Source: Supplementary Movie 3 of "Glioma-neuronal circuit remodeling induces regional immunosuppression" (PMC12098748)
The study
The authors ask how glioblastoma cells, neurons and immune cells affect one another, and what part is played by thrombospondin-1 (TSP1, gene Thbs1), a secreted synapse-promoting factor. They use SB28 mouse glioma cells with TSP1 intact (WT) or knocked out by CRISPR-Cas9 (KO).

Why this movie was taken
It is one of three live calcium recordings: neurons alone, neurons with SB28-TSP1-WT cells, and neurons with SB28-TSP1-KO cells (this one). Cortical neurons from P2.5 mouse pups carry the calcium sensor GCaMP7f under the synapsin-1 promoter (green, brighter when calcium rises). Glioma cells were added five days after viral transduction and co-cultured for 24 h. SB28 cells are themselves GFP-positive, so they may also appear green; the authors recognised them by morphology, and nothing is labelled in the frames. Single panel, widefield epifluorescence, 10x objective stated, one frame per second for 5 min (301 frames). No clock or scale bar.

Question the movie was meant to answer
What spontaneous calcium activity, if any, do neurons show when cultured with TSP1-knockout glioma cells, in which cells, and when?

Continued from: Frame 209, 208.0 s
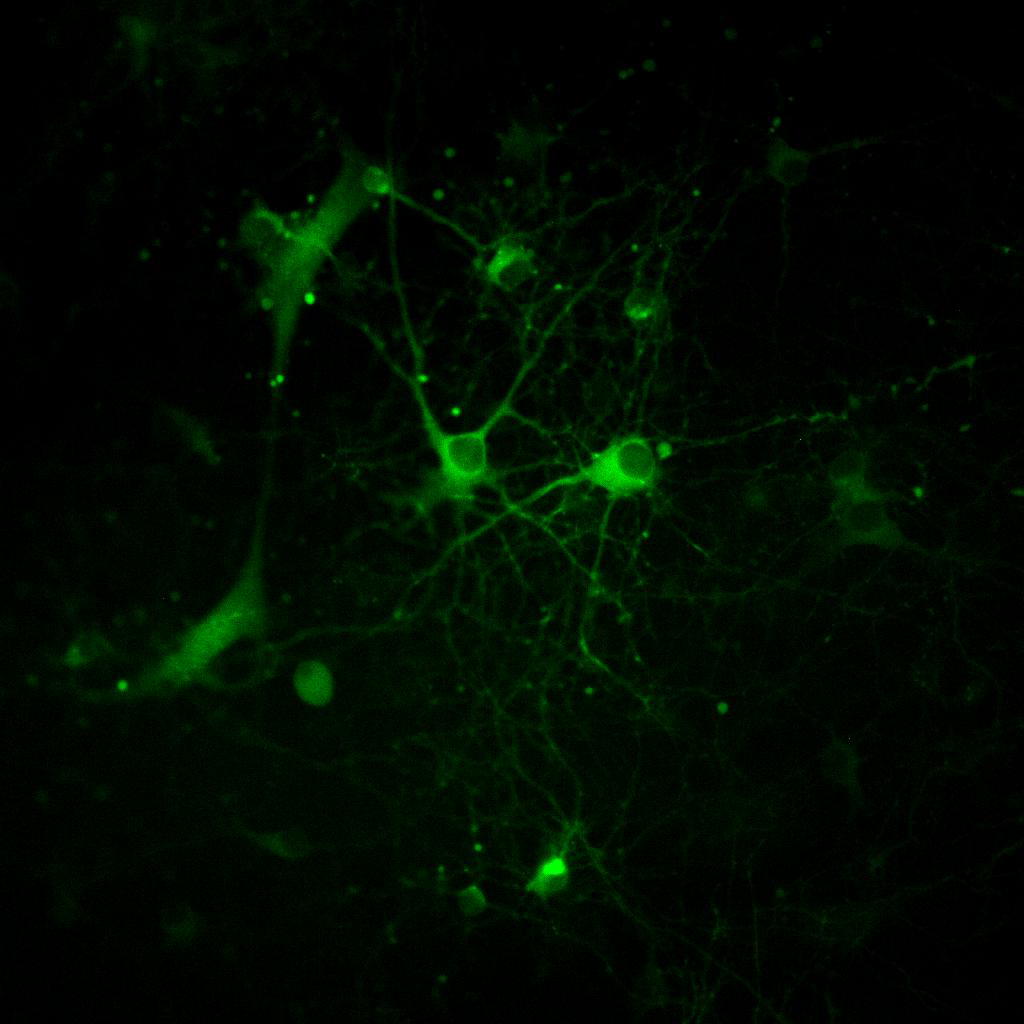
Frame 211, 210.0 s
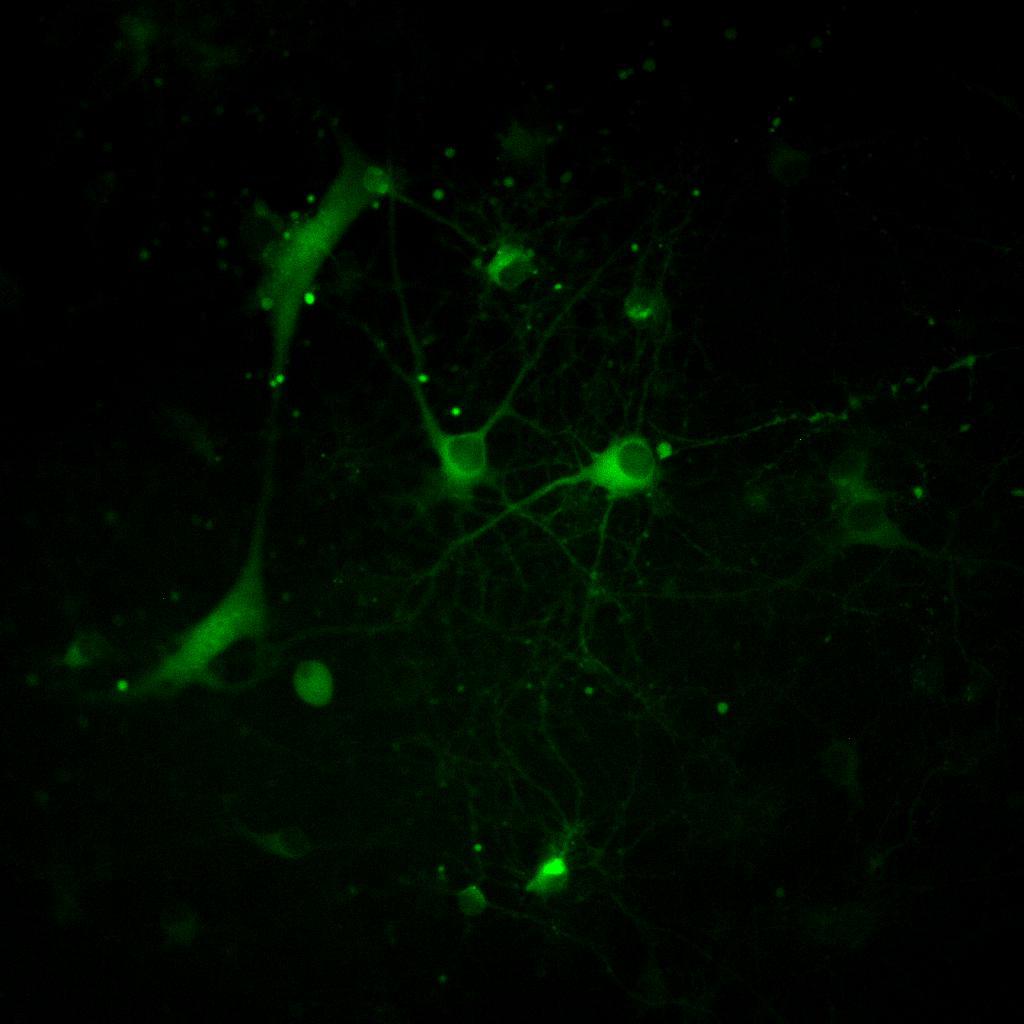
The neurons clear calcium from their sixth burst, with no renewed firing over these two seconds. The fine mesh and outlying branches lose much of their signal by 209 s and dim further by 210 s, as pumps and exchangers extrude calcium and GCaMP releases it. The left central soma loses half its rise in about 1.7 s, against about 0.9 s in the right soma, which responded less; a larger calcium load probably takes longer to clear.

The rounded cell again clears its long process sooner than its soma, which loses half in nearly 3 s, repeating the order after the fourth burst. The dim cell on the spindle's other flank fades faster, with about a fifth of its rise left at 210 s, so calcium load or clearance differs between the two.

The small elongated cell roughly halves each second over this interval, much faster than after its earlier prolonged rise. It has now flashed with the network and cleared like a neuron, so its earlier long glow probably reflected sustained firing. The upper paired soma falls back toward its resting level, as after a small neuronal response. The spindle cells stay steady and the flat cells stay dark.

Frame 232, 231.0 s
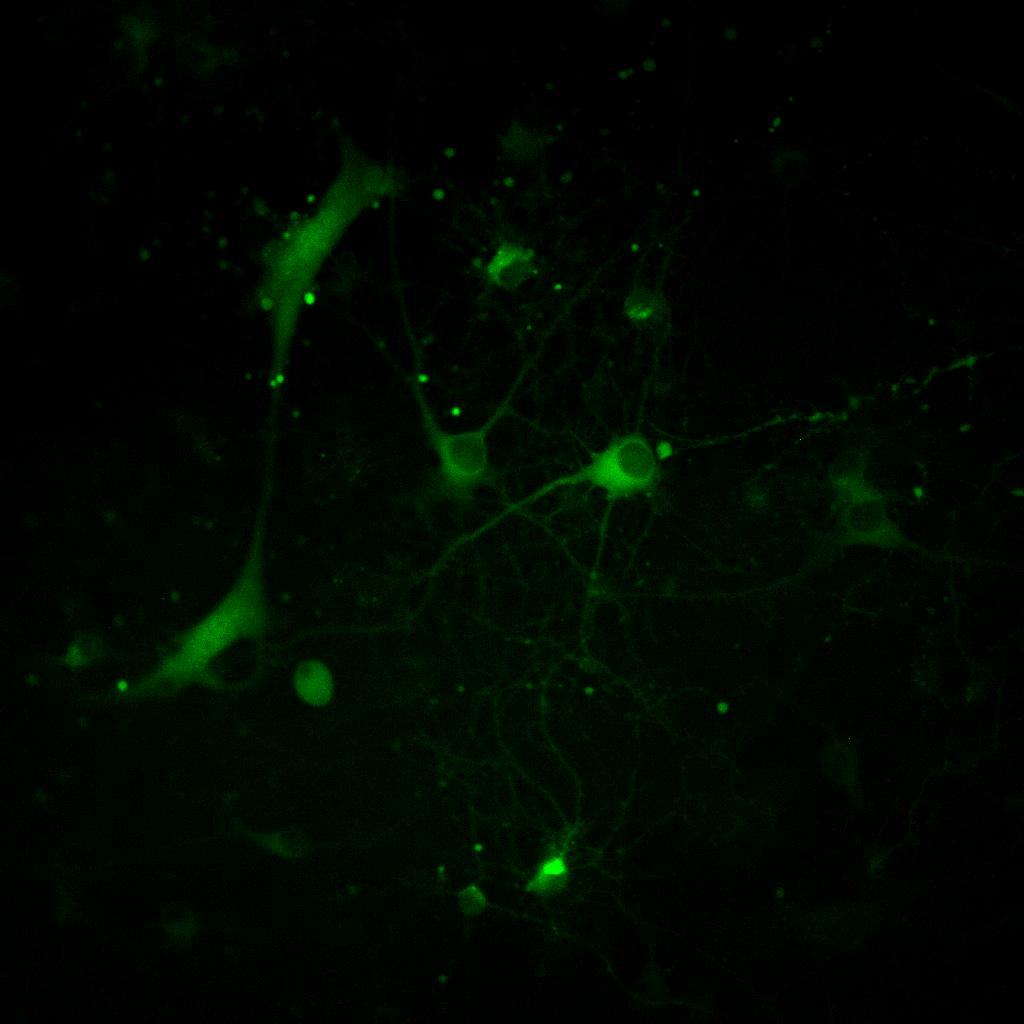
The neurons finish clearing calcium from their sixth burst and return to rest, with no seventh shared burst. The rounded cell at the upper spindle's end has nearly lost its visible process by 214 s, and its soma is barely distinguishable by 217 s. This is the same sequence, over about the same time, as after the fourth burst, so slow somatic clearance is probably a stable property of this cell. The left central soma also has a long tail, with about a seventh of its rise left at 216 s, so large calcium loads outlast the burst in more than one neuron. The small elongated cell fades further without a prolonged glow, so it probably received only a brief calcium load. The right central and bright-capped neurons show no separate flash, unlike in earlier rests.

The flat, glia-like cells start no visible wave in the 23 s after this burst, so even widespread neuronal firing does not reliably trigger them. This weakens the neuron-to-glia link suggested at 188 s: release may be largely independent, or depend on the cells' store and receptor state. The spindle cells hold steady.

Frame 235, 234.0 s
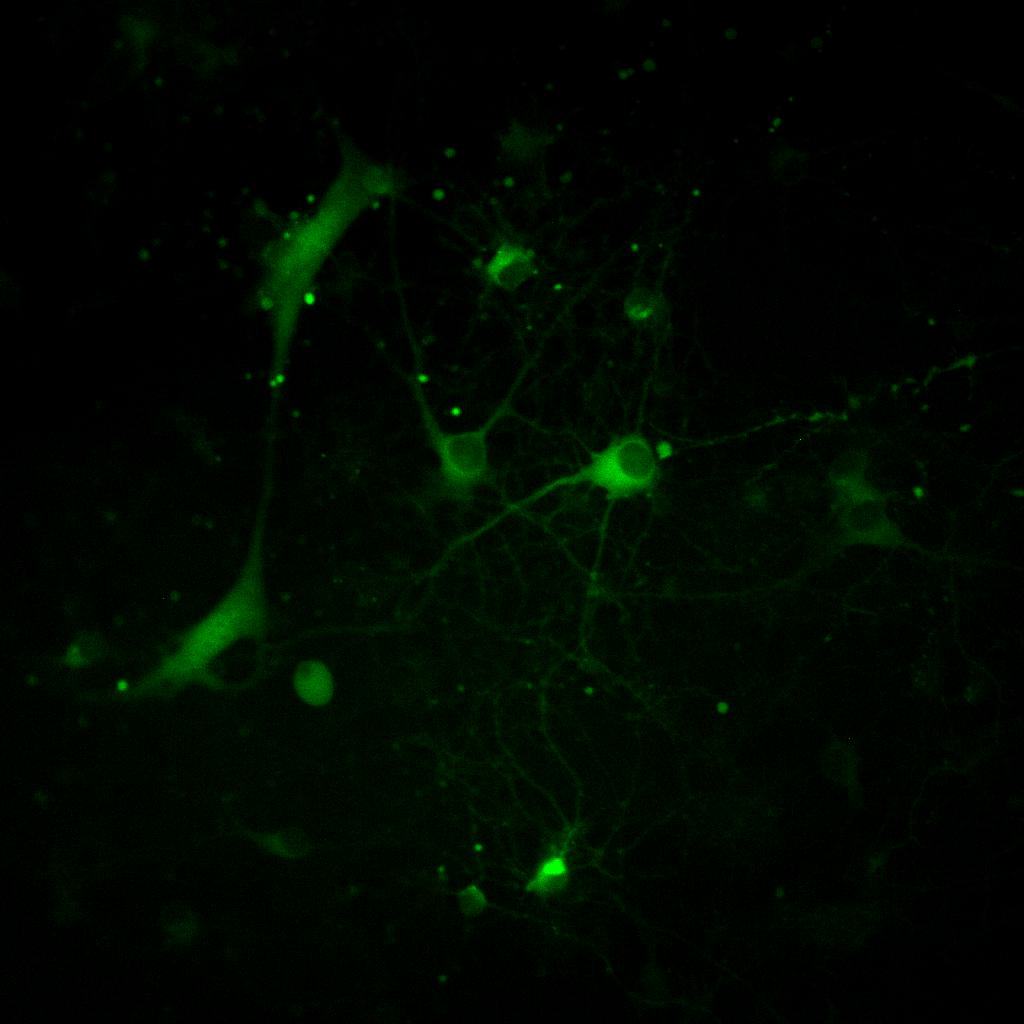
The neurons fire a seventh shared burst, about 24 s after the sixth, and the weakest so far. Between 231 and 232 s calcium rises by about 13% in the right central soma, with fine neurites around it and toward the bright-capped neuron, while the left central soma stays almost silent. The dim cell on the upper spindle's flank flashes clearly; the rounded cell at its end and its long process respond weakly. The strongest somatic response among the larger cells is in the small soma that this process passes, which rises by more than a third along with its short radiating dendrites; it barely changed in the second burst, so recruitment varies from burst to burst.

The left central neuron led the sixth burst and is nearly absent here. Depression of its inputs after that large response, or a burst that simply drew on other neurons, could explain this. The right central and bright-capped neurons, which often flash as a pair, both take part.

The flanking cell has largely faded by 233 s and much of the mesh by 234 s, whereas the rounded soma stays faintly visible, again clearing slowly.

The intervals now span about 11 to 62 s, further evidence against a fixed rhythm. The flat cells stay dark, and the spindle cells show no clear response.

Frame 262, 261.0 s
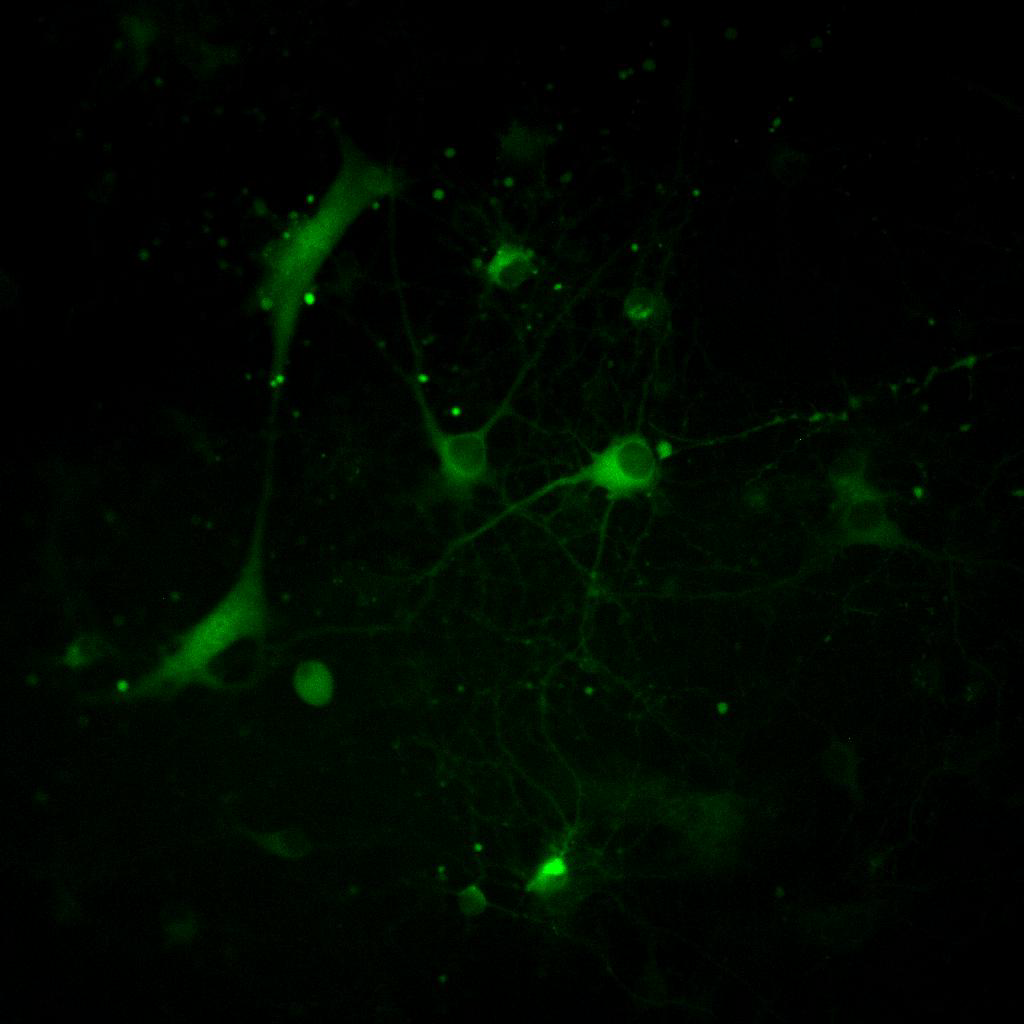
The neurons return to rest after their seventh burst, and about 27 s after that burst began a new slow calcium rise starts in the flat, glia-like cells. The broad, lobed area beside the bright-capped neuron is dark through 258 s; its end nearest that neuron lights at 259–260 s and the signal has begun to fill the rest by 261 s, while the flat cell nearer the culture edge remains dark. The waves at 50 and 160 s also lit this lobed cell before the edge cell. The present wave starts at its inner end, as at 50 s, whereas the one at 160 s began farther out, so the favoured origin is probably this cell and not one fixed point in it.

The long delay, after no visible wave followed the sixth burst, further favours release that is largely independent of neuronal firing, perhaps once IP3 receptors and ER stores have recovered.

The rounded cell at the upper spindle's end has faded and both central somata hold steady. At 254 s the bright-capped neuron flashes briefly, as does a neurite near the upper small soma, without recruiting others, so no eighth shared burst is seen. The spindle cells' signal stays constant.

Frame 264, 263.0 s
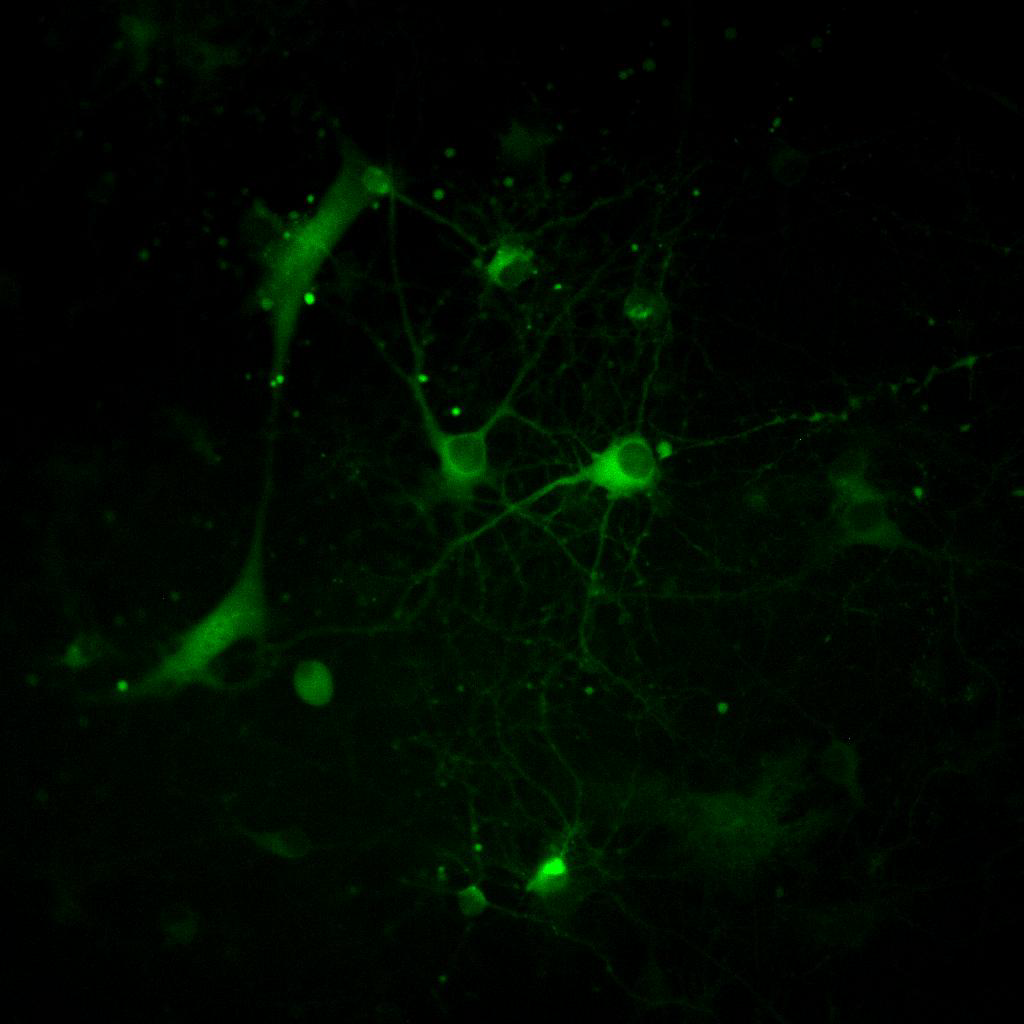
The neurons fire an eighth shared burst about 30 s after the seventh, while the flat, glia-like cells' slow wave travels outward. Between 261 and 262 s calcium jumps in dendrites and a dense mesh around both central neurons. The left soma rises by about half, less than in the sixth burst, and the right by over 40%, its strongest response so far, so spike number or synaptic drive per neuron probably varies independently between bursts. The rounded cell, its long process, the dim flanking cell and the small elongated cell join again. A soma beside the lobed flat cell rises by about 80% with its processes, more than in any earlier burst. The far outlying soma responds only weakly, and the paired somata do not. By 263 s the mesh is dimming, while the rounded cell and its process remain above rest.

The flat cells' signal fills the outer part of the lobed area within these two seconds as its inner part fades, supporting the outward route. This wave began before the burst, so the burst did not start it. Glial transmitter release could have helped ignite the neurons, but earlier bursts arose with these cells dark. The spindle cells show no clear response.

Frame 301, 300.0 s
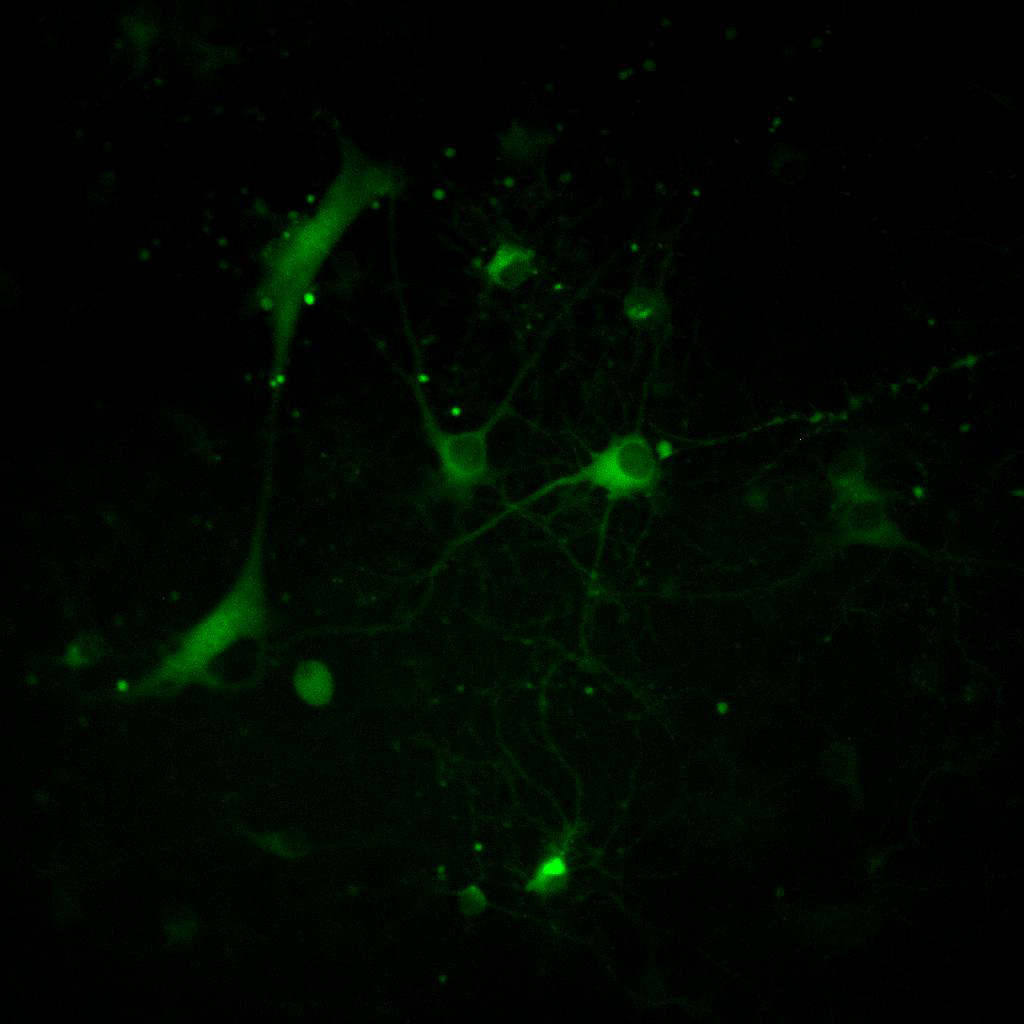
The neurons return to rest after their eighth burst, while the flat, glia-like cells complete their slow wave outward. The edge cell lights from its inner part at 265 s to its tip by 268 s as the lobed area beside the bright-capped neuron fades; both are nearly dark by 275 s. In all three waves that involved both cells, the lobed one lit first, whereas waves starting at the edge cell's tip never entered it. This supports coupling between neighbours, probably through gap junctions or released ATP, that works mainly outward.

The fine mesh dims, and the rounded cell and its process fade again. No ninth shared burst appears. At 299 s the bright-capped neuron and the upper of the paired somata rise weakly, so small local activity continues to the end.

Over five minutes eight irregular bursts recruited overlapping sets of neurons, with smaller events between them, so the network stays excitable and connected beside TSP1-knockout tumour cells, probably through the neurons' own synapses. The study's single neuron-only and TSP1-intact recordings show seven and nine large bursts in the same time, so one movie of each cannot show an effect of tumour TSP1. The spindle cells show no calcium response that can be separated from their GFP.

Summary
Cortical neurons, probably coupled by recurrent excitatory synapses, fired eight brief shared bursts beside TSP1-knockout glioma cells, at 3, 43, 105, 138, 149, 208, 232 and 262 s. Calcium usually rose within one frame in dendrites, fine neurites and variable sets of somata. Spikes probably opened calcium channels, with NMDA receptors adding calcium. Most signal halved in 1–2 s, while one rounded soma took 2–3 s. Intervals of 11 to 62 s suggest chance ignition of an excitable network; large bursts tended to follow long rests, but loosely.

Between bursts the right central neuron flashed weakly eight times (5–11%), seven of them with the bright-capped neuron, while the left central neuron stayed quiet.

Flat, glia-like cells ran a slower system. Their calcium waves lasted many seconds (0–8, 37–46, 50–65, 117–132, 160–175 and 259–275 s), probably through IP3-driven ER release, with no consistent timing to the bursts. The spindle cells, probably SB28, stayed nearly constant, as expected of their own GFP.

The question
The neurons show spontaneous, irregular, synchronous bursts. These recruit both central neurons (the left barely at 232 s), their dendrites and the neurite mesh, and often a rounded cell at the upper spindle's end and a dim cell on its flank. A small elongated cell joins at 105, 208 and 262 s. The upper of the paired somata rises by about a tenth in four bursts; the lower shows no clear response. Smaller events involve mainly the right central and bright-capped neurons, clearest at 39, 86, 183 and 197 s.

The movie clearly answers whether and when shared bursts occur, but only partly in which cells: identities rest on shape, and single spikes may be missed. The neuron-only and TSP1-intact movies show seven and nine large bursts in five minutes, so burst number is similar; with one field each, TSP1's effect cannot be judged.

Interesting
First, the right central and bright-capped neurons repeatedly fired together without igniting the network (for example 39, 86 and 197 s). The coincidence is more than chance would give; a direct connection or shared input is a guess. Paired patch recording, and stimulating one cell while imaging faster, would test it.

Second, calcium passed from the lobed flat cell to the edge cell three times (50–65, 160–175 and 259–275 s), but waves starting at the edge cell's tip (37 and 117 s) did not pass back. This suggests coupled glia with a preferred direction. Similar flat, slow cells appear in the neuron-only movie, so they need no tumour. I am confident of the waves, less of cell identity. Staining for GFAP afterwards, and blocking IP3 receptors, gap junctions or ATP receptors, would test it.

Third, burst recruitment varied: the left central soma rose 93% at 208 s but at most 5% at 232 s, and the rounded cell responded weakly at 149 s although most of the network responded more strongly than 11 s before. Depression at particular inputs may contribute, not general exhaustion; confidence is moderate. Faster imaging with paired stimulation at controlled intervals would test it.

